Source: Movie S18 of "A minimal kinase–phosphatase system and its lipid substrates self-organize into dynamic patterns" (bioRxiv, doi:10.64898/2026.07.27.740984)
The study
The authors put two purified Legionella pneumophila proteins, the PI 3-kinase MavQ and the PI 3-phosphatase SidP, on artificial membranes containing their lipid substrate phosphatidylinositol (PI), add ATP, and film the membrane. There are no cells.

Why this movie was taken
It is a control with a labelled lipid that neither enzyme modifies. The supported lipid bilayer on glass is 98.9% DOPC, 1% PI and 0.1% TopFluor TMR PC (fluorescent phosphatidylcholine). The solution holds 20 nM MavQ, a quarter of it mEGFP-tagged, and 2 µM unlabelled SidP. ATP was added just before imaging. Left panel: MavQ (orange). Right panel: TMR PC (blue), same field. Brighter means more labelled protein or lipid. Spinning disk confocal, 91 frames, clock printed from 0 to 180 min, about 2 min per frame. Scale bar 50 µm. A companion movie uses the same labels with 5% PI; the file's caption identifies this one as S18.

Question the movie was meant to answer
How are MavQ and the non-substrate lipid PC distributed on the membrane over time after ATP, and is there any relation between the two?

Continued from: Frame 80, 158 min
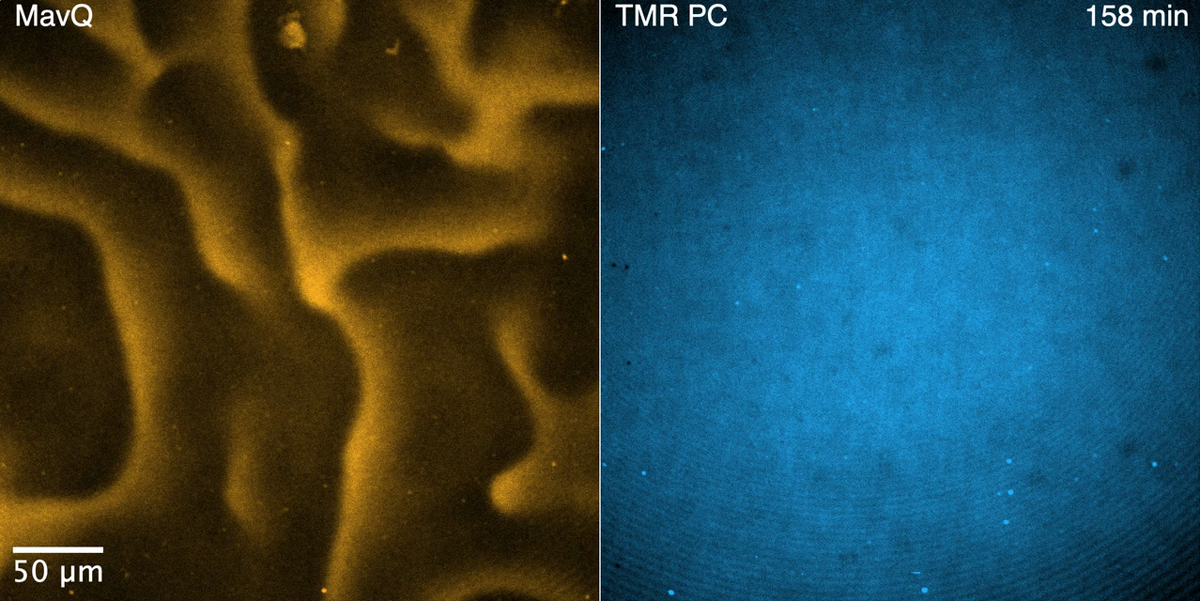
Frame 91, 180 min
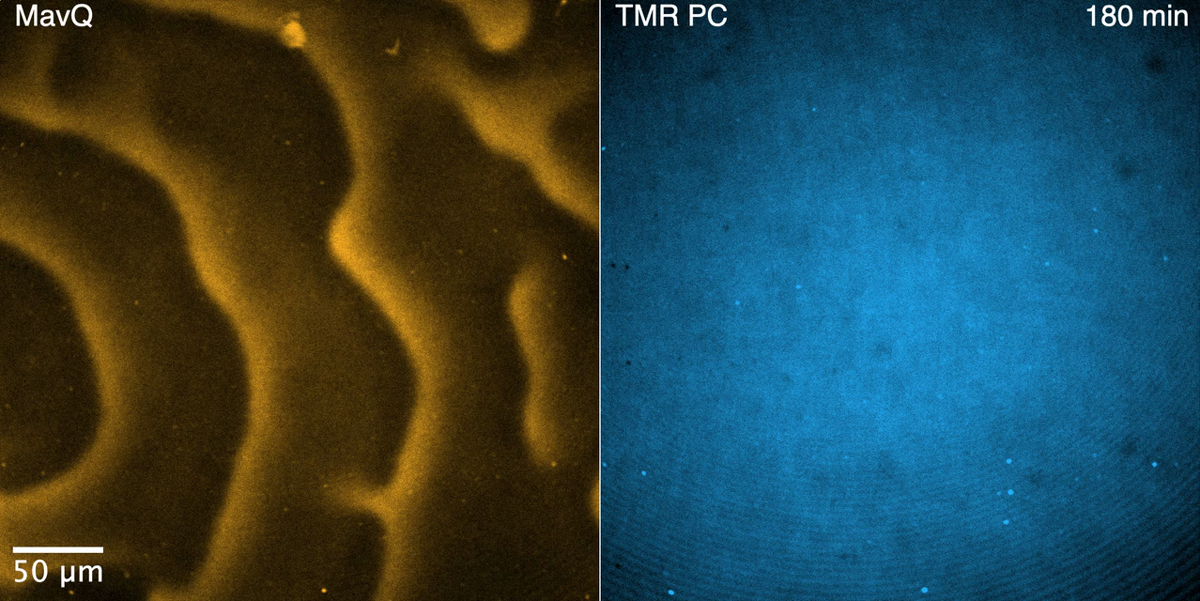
MavQ waves have become more orderly, with the broken network replaced across much of the field by nested arcs moving the same way. The left-hand band of 158 min crossed to right of centre at about 7 µm/min, and two more arcs followed it from the left. They are 80–90 µm apart and pass one point about every 12 min. This regularity suggests a repeating source near or beyond the left edge, perhaps a spiral core or a spot that keeps refiring, though neither is visible.

The pulse that appeared behind the long band travelled on as a free-ended segment, holding a length near 110 µm from 170 min without curling. The long band separated from the transverse band at their junction by 164 min. A piece of the band behind it was cut off, shrank to a spot by 172 min, then spread again and joined a neighbouring band by 176–178, so a nearly cleared remnant can reseed MavQ recruitment.

Waves keep their speed at 180 min, so ATP and PI cycling still suffice, but crests are somewhat dimmer than at 102 min and the gaps brighter. PC stays intact and about 1.4% dimmer under the arcs, so even the ordered waves carry a shallow PC dip.

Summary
MavQ and SidP run a PI–PI3P cycle that organises MavQ into travelling waves on a fluid bilayer. Neither PI3P nor SidP is labelled, so the mechanism is inferred: MavQ makes PI3P, which recruits more MavQ, until SidP prevails, MavQ leaves and PI recovers.

MavQ began near background at 0 min, formed soft patches by 6 min, and was cleared from the first-loaded regions by 8–10 min. By 14 min it travelled as pulses with a soft front and a sharp rear, mostly at 6–7 µm/min thereafter. Colliding waves annihilated (68–72 min), broken ends grew and hooked back without completing a spiral (118–132 min), and recovered membrane fired again (152–158 min). By 180 min nested arcs passed about every 12 min.

The cycle lasted three hours, but not unchanged: crests dimmed by about 15% between 102 and 180 min, and MavQ in the gaps rose throughout. PC stayed a continuous sheet with a faint inverse copy of the MavQ pattern.

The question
MavQ is distributed in moving waves. PC looks even by eye, but it is weakly excluded from MavQ-dense membrane: about 0.5% dimmer under the first patches at 6 min (near the detection limit), 1% at 10 min, about 2% at 48 min and 1.4% at 180 min. The dip deepens with MavQ density, lies within a few micrometres of the bright rear crest, and disappears within about a frame or two of MavQ leaving. Patterns taken from distant times or shifted in space show no such match, and neither does the nearly uniform 4 min frame.

Because neither enzyme modifies PC, this is an indirect effect. Crowding by dense bound protein is the likely cause; sideways pushing of lipid by protein gradients is possible. Two other films of this study help. With 5% PI the same PC dips further, by about 4% at 48 min. With labelled PI at 1%, the signal rises under MavQ by about 4–9% from 48 min on, so the PC dip is not a general dimming of the dye beneath MavQ. PC's overall loss, mostly in the first 2 min, preceded strong patterning and probably reflects bleaching or focus. The saturated centre at 0 min is uninformative, and slow or very broad PC changes would be missed.

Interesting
1. MavQ persists in part of the upper right. A small hub where several bands meet stays loaded from about 84 to 164 min while clearing invades around it; then clearing sweeps through. Its form favours a wave junction over a spiral core, but why SidP fails to clear it is unknown. Phase maps with faster imaging and a PI3P probe would test it.

2. MavQ in the gaps rises nearly threefold between 48 and 180 min. SidP may weaken, recovery may become incomplete, or protein may adsorb nonspecifically. The rise is clear, its cause is not. Adding fresh SidP late, or using kinase-dead MavQ, would separate these.

3. MavQ waves become ordered, from an irregular network to nested arcs. A periodic source may be entraining the field, perhaps a spiral or a refiring spot. The order is clear by 180 min, but the source is unseen. A wider field, or locally erasing the source by uncaging an inhibitor, would test it.

